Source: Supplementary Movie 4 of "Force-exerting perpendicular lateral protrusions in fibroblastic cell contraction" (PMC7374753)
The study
The authors culture cells on suspended, parallel polystyrene nanofibres that imitate aligned extracellular matrix. They film how cells behave on these fibres and between them. The fibres can bend, so they also serve as force sensors.

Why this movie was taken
It is one of a set comparing different cell types on aligned fibres. This one shows an NIH-3T3 mouse fibroblast; no drug or genetic treatment is mentioned. It is a single-panel, transmitted-light (phase) time-lapse with no fluorescent marker. The long horizontal lines are the fibres; in the general methods they are about 250 nm in diameter, 8-10 µm apart and coated with fibronectin. Arrows, where they appear, were added by the authors. The printed clock is in minutes:seconds and runs from 00:00 to 43:59; the frame interval for this movie is not stated. Scale bar 50 µm.

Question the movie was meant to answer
What does a 3T3 fibroblast on parallel fibres do along its sides over time, and do the nearby fibres change in any way?

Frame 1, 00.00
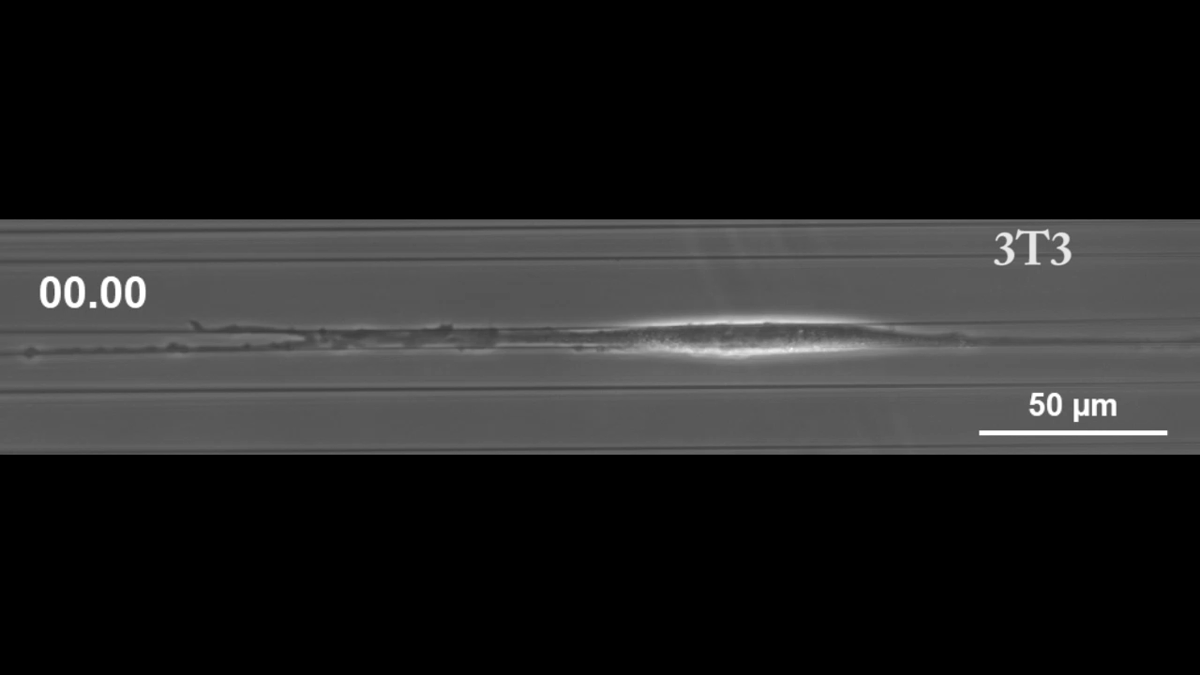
This fibroblast is stretched between two suspended, fibronectin-coated fibres, which act as its only footholds. In fibroblasts generally, integrins bind the fibronectin and cluster into adhesions, and actomyosin bundles between them pull the cell into a taut spindle. Rac- and Arp2/3-driven actin networks push the membrane outward, while formins and bundling proteins build finger-like protrusions. With no flat surface beneath it, a cell can extend sideways only into open medium, and it gains a new foothold only if a protrusion touches another fibre. Because the fibres bend, any sideways pull through such a contact should show as deflection, so the movie tests both lateral protrusion and force.

At the start the cell is strongly polarised along the fibres. Its thick body, about 80 µm long and ringed by a phase halo that indicates a rounded, three-dimensional shape, tapers into long, thin processes, and one end forks to follow both fibres separately. Which end leads cannot be told from one frame. The flank facing the next free fibre, roughly 10 µm away, is slightly uneven, perhaps early membrane ruffling, but nothing visibly crosses the gap. That neighbouring fibre is straight, so there is no sign yet that the cell is pulling on it.

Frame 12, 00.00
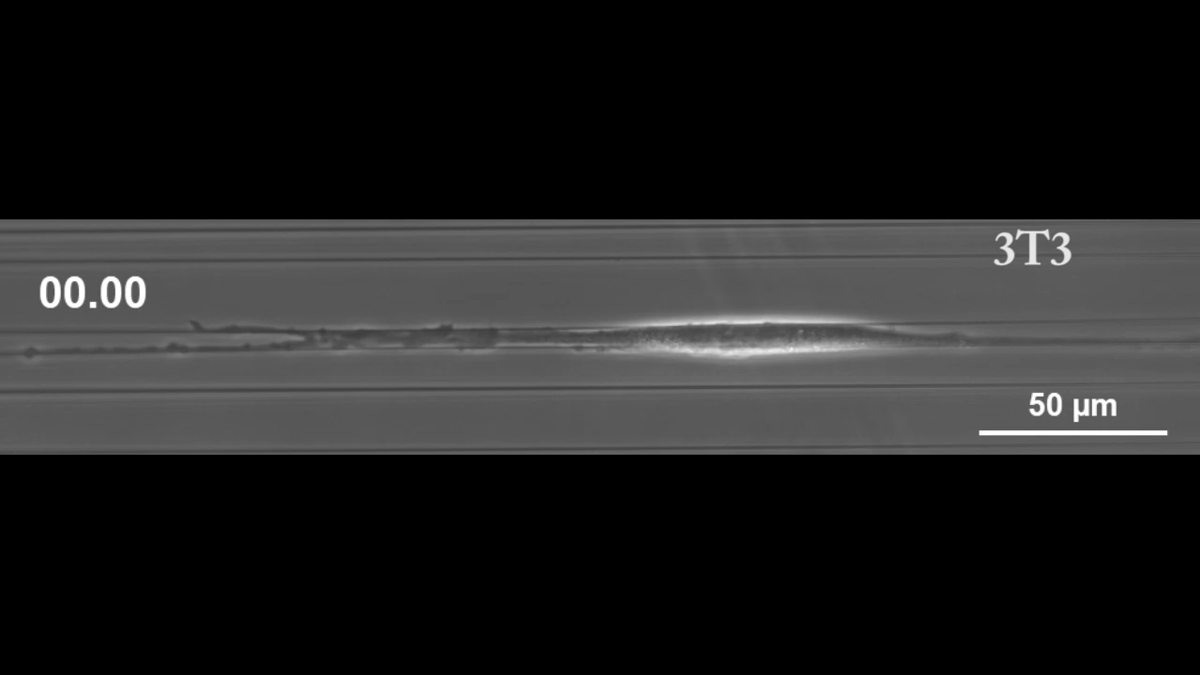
The fibroblast has not visibly changed, and the clock still reads 00.00, so this is effectively the same moment. The cell keeps its taut spindle shape between its two fibres, its flanks send nothing across the gaps, and the neighbouring fibres remain straight. Because no time has passed on the clock, this stillness says nothing about whether the cell's edge is quiet. Actin at a fibroblast's edge typically turns over within seconds to minutes, so the pair serves only as a baseline for judging later side protrusions or fibre bending.

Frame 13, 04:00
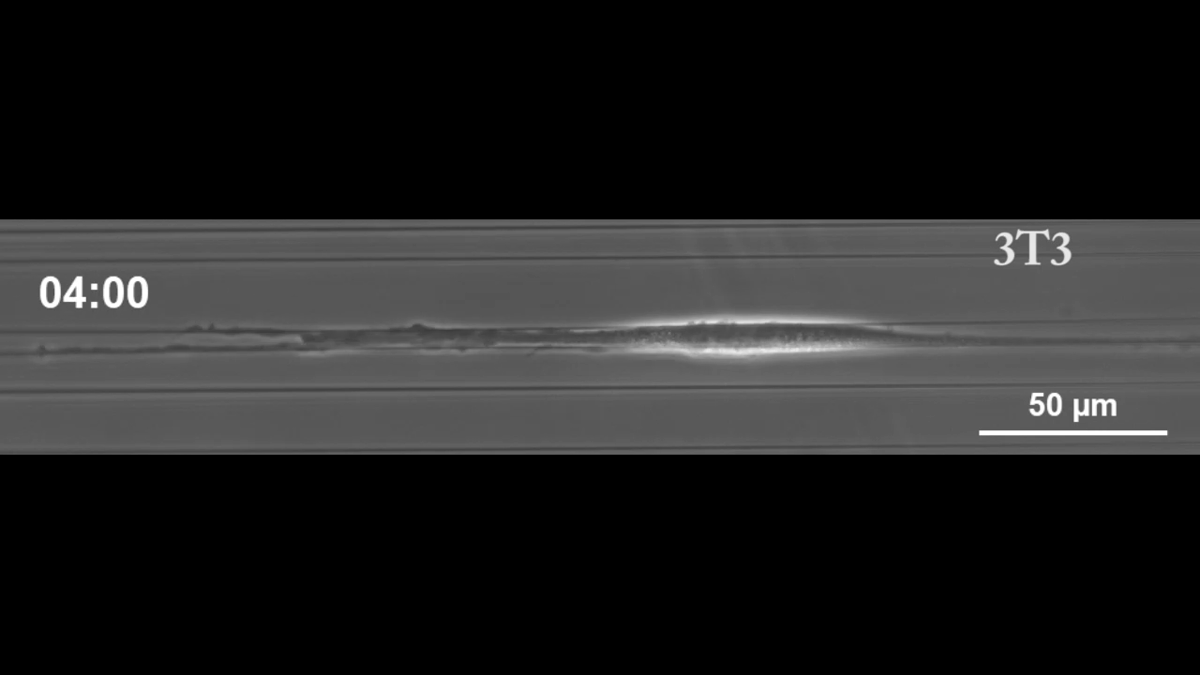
The fibroblast is remodelling its membrane along the fibres it already holds and sending out its first sideways spike, while its body stays put. Over these four minutes the swellings on the forked process rearrange: one prominent lump on the longer branch is gone, that branch's tip has drawn back about 3 µm, and the raised tip of the shorter branch now lies closer to its fibre. The bump between the fork and the body now lies about 8 µm nearer the fork, either carried there or replaced, and the body's upper flank carries a few low irregularities. These are probably local, actin-driven ruffles that form and fold back within minutes.

On the lower side of the process, near the body, a thin oblique spike has appeared where the held fibre was bare of any projection. It is about 5-6 µm long but leans along the cell, so it reaches only about 2 µm into the gap. It may be a bundled-actin probe or the folded edge of a ruffle.

It does not cross to the neighbouring fibre, which remains straight. The edge is therefore active, but the cell has gained no visible sideways foothold through which to pull.

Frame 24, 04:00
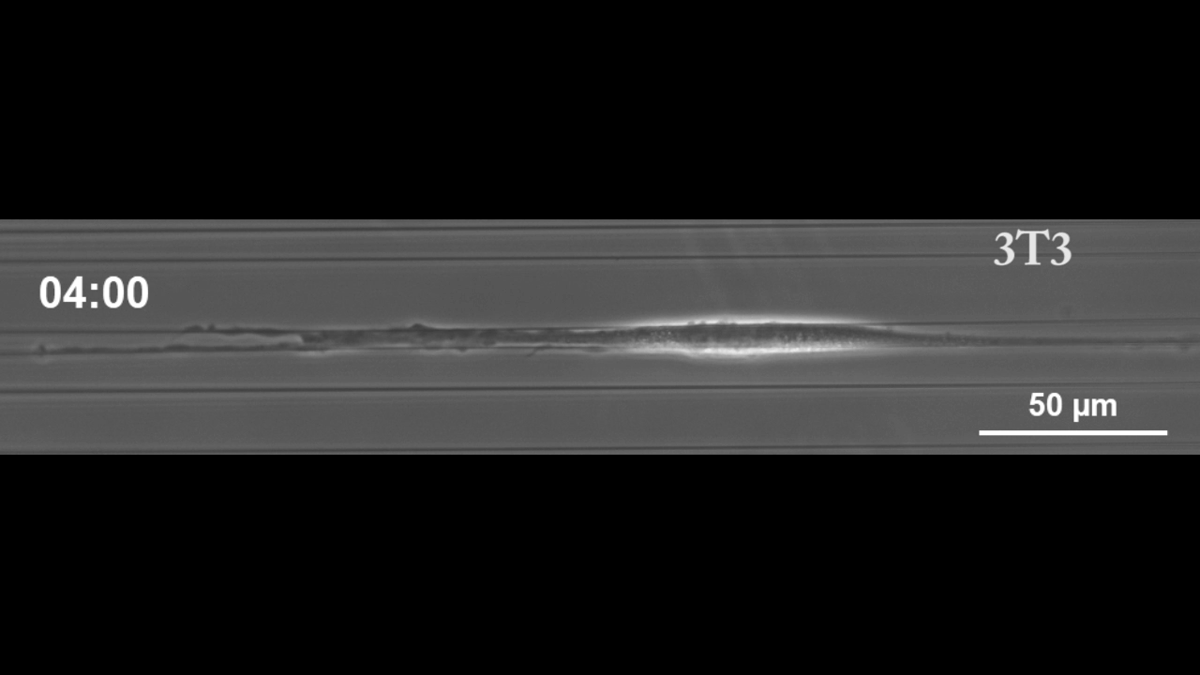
The fibroblast has not visibly changed: the clock still reads 04:00, and the bumps on its flank, the forked process and the granular body all match, so this is the same moment held rather than a pause in the cell's activity. It therefore cannot show whether the small membrane folds seen at four minutes are persisting or already collapsing.

The held view does show how far sideways exploration has got. The folds on the body stay low against its flank, and a short, thin, oblique spike stands on the lower side of the process near the body. The spike may be a filopodium-like, bundled-actin extension, but without a label a membrane fold or a retraction fibre is equally possible. Neither the folds nor the spike visibly reaches the next fibre, which remains straight, so there is still no sign of a new adhesion transmitting contractile force across the gap.

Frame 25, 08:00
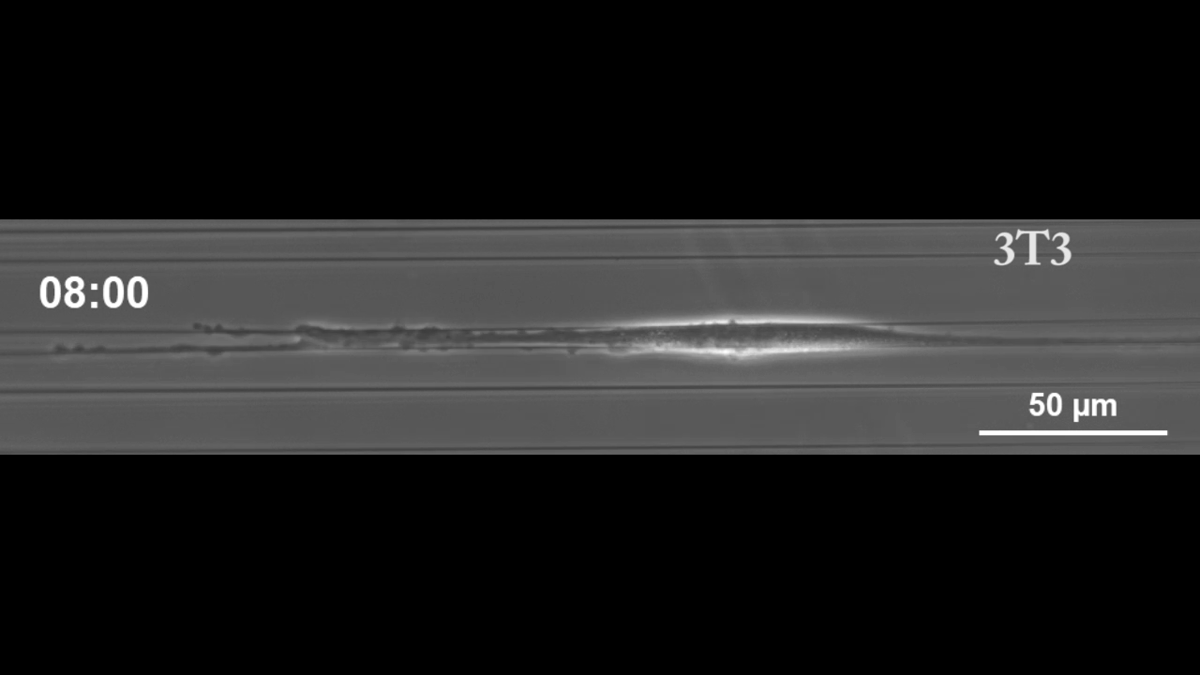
The fibroblast is pulling in the ends of its forked process while its body stays in place. The tip of the longer branch now lies roughly 5 µm nearer the body, and the shorter branch has drawn back slightly less. Both distal stretches have changed from mostly smooth strands into rows of small beads. Probably adhesions near the tips are releasing and actomyosin tension is drawing the processes back, so that surplus membrane gathers into lumps; local ruffling could also produce the beads. The shortening hints that this is the trailing end, but a leading process can also retract briefly, and the body has not clearly advanced.

Along the flanks, the oblique spike near the body is gone and the bumps on the process have rearranged, with a small new one on the upper side of the body. These extensions are therefore short-lived, turning over within four minutes. None reaches a neighbouring fibre, and those fibres remain straight, so no sideways pull is evident.

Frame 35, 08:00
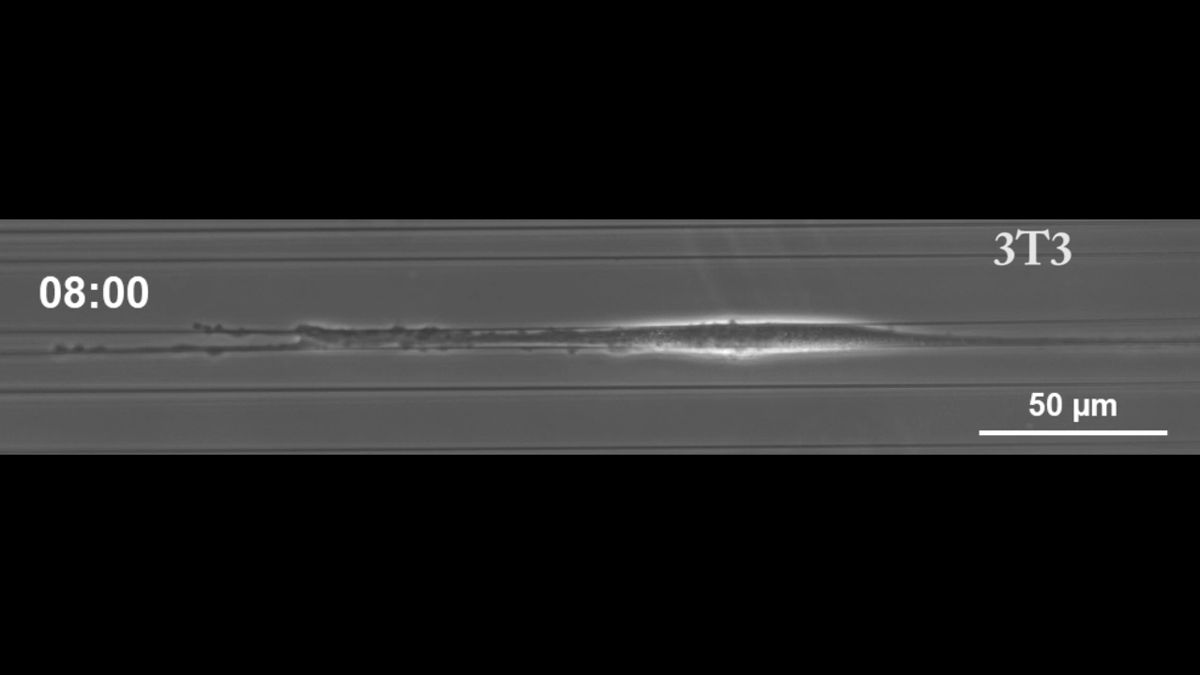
The fibroblast has not visibly changed: the clock still reads 08:00 and the beaded branches, fork and body all match. This is the same moment held, so it cannot show whether the retraction of the branches is continuing or has stalled.

The held view does show how the cell is built at the fork. Its cytoplasm spans the narrow gap between its two fibres and ends there in a short edge, beyond which only a thin strand follows each fibre. In cells held at separate anchor points, such free edges are typically kept taut by cortical actomyosin, which probably applies here too. Just behind the fork, a low shoulder of membrane bulges outward past the upper fibre. It may be a ruffle or membrane gathered as the branches shorten, and one moment cannot separate these. It stops well short of the next fibre, which remains straight, so no sideways pull is evident.

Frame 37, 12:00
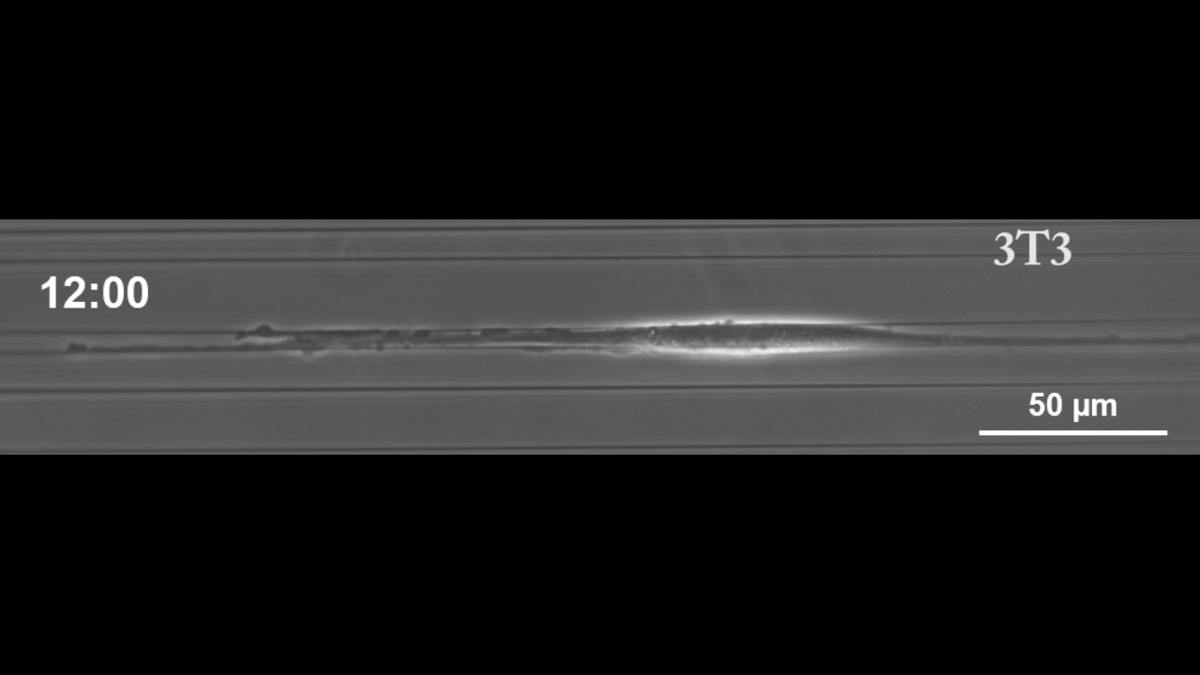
The fibroblast is still reeling in its forked process, and the two branches are now retracting at clearly different rates. The shorter branch has drawn back about 11 µm in four minutes, while the longer one has lost only about 3 µm, reversing their earlier order. Each branch is therefore probably held by its own adhesions, and those on the shorter one have let go more readily under actomyosin tension. The separate beads at the longer tip have given way to one compact, two-lobed lump, and the shorter branch also ends in a bulkier knob. This fits surplus membrane and cytoplasm piling up as the strands shorten, though ruffling at the tips could contribute.

The body has not clearly advanced, so the case for this being the trailing end rests on continued retraction alone. Its flanks carry only low bumps, none crossing a gap, and the neighbouring fibres remain straight, showing no sideways pull.

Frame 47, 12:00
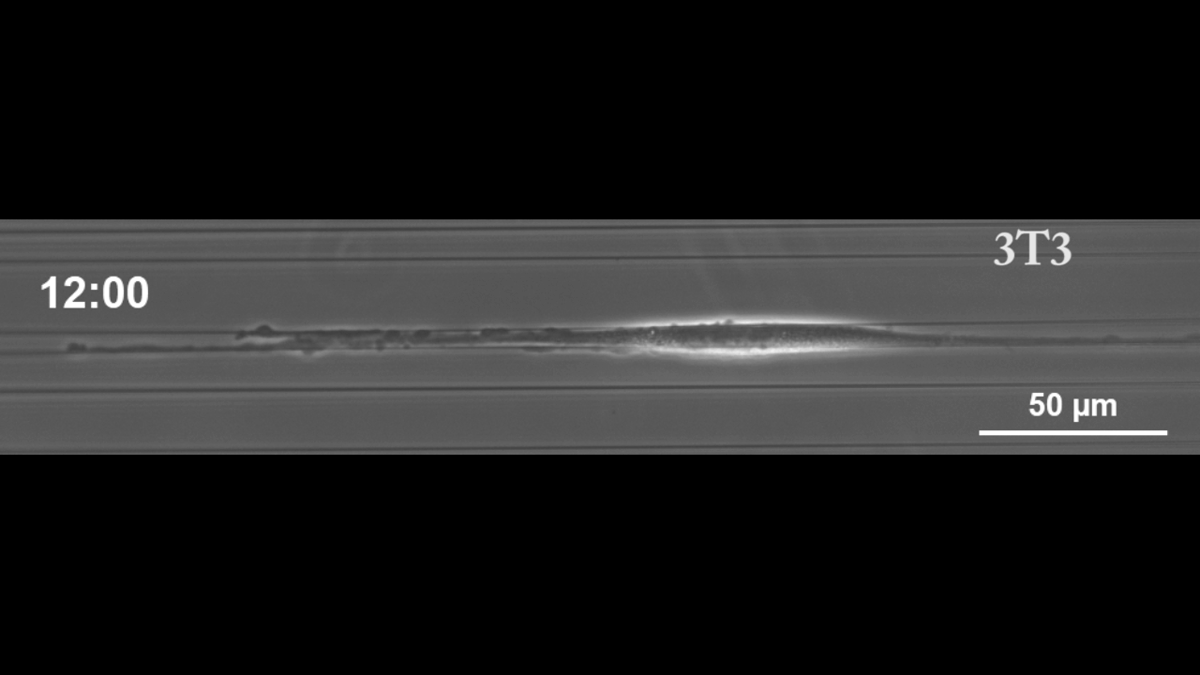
The fibroblast has not visibly changed: the clock still reads 12:00 and the branch tips, fork and body all match. This is the same moment held, so it cannot show whether the branches are still retracting.

The held view does show where the cell's side activity sits. Between the fork and the body, thickened patches of cytoplasm about 7-8 µm long lie against the two fibres the cell already holds, and one bulges 1-2 µm past the lower fibre into the open gap. They are probably actin-driven membrane folds rising where the cell grips a fibre, since integrin adhesions commonly activate Rac nearby. Cytoplasm displaced by the shortening branches could look the same. The next fibre is about 10 µm away, so even this bulge spans only a small part of the gap. That fibre remains straight, with no sign of a sideways pull.

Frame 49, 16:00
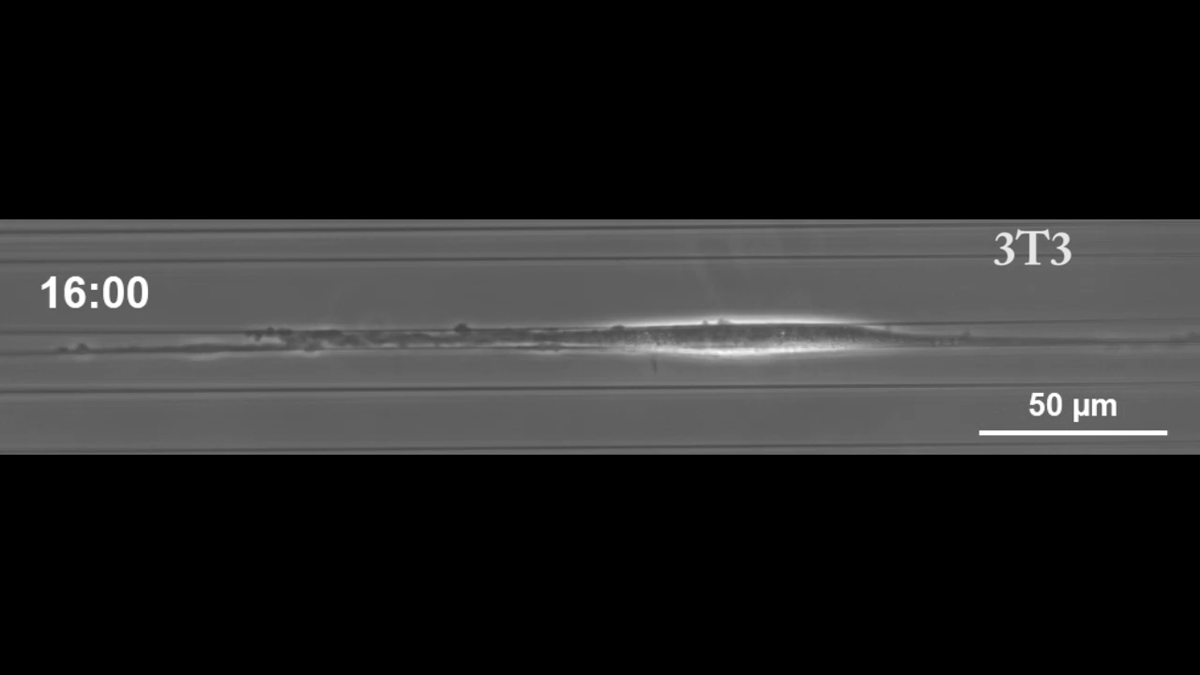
The fibroblast has now sent its clearest sideways probe into a gap: a thin spike stands almost perpendicular to the lower flank, near the forked-process end of the body. About 5 µm of it stands clear of the flank, and its tip is roughly two-thirds of the way from the lower held fibre to the next one, about 4 µm short of contact. It may be a filopodium-like extension of bundled actin, probably built by formin-driven elongation, or a membrane ruffle that has folded into a denser strand; without a label the two cannot be separated. A retraction fibre is less likely because no earlier contact was visible there. The neighbouring fibre remains straight, so the cell shows no sign of pulling through the spike.

A rounded membrane bump has also risen on the upper side of the process, probably a local ruffle. Meanwhile retraction has slowed sharply: the shorter branch has lost only about 2 µm, and the longer branch's two-lobed lump has become one small bump with a low swelling just beyond it. The remaining adhesions may be holding, or the tip may be briefly re-extending. That weakens the case for this being a steadily retracting trailing end.

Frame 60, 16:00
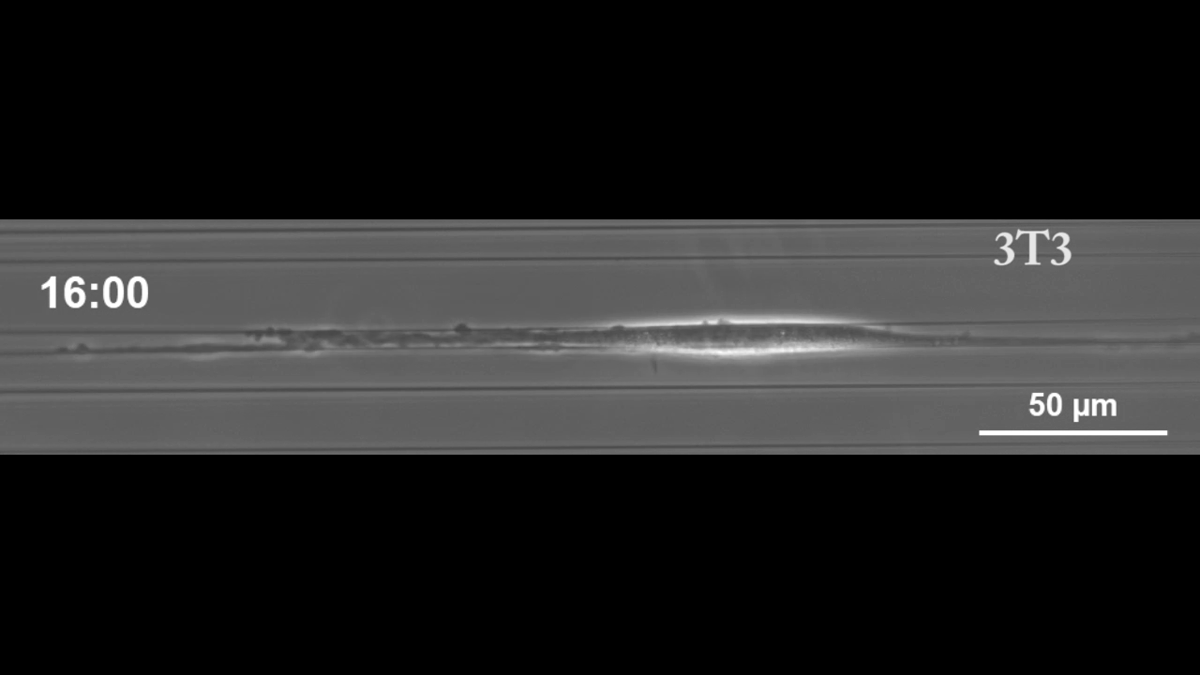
The fibroblast has not visibly changed: the clock still reads 16:00, and the spike, membrane bumps and branch tips all match. This is the same moment held, so it cannot show whether the sideways spike is growing, stable or about to fold back.

The held view does show that the cell's two ends grip differently. The forked process lies along both fibres, whereas at the other end the cytoplasm leaves the upper fibre just past the body and continues as a single tapering process along the lower one. Contractile tension at that end is therefore probably carried mainly by adhesions on one fibre. A few small bumps sit on this process near the body, so membrane activity is not confined to the forked end, but neither end can yet be called the leading one. The spike still stops about 4 µm short of the next fibre, which remains straight, with no sign of a sideways pull.

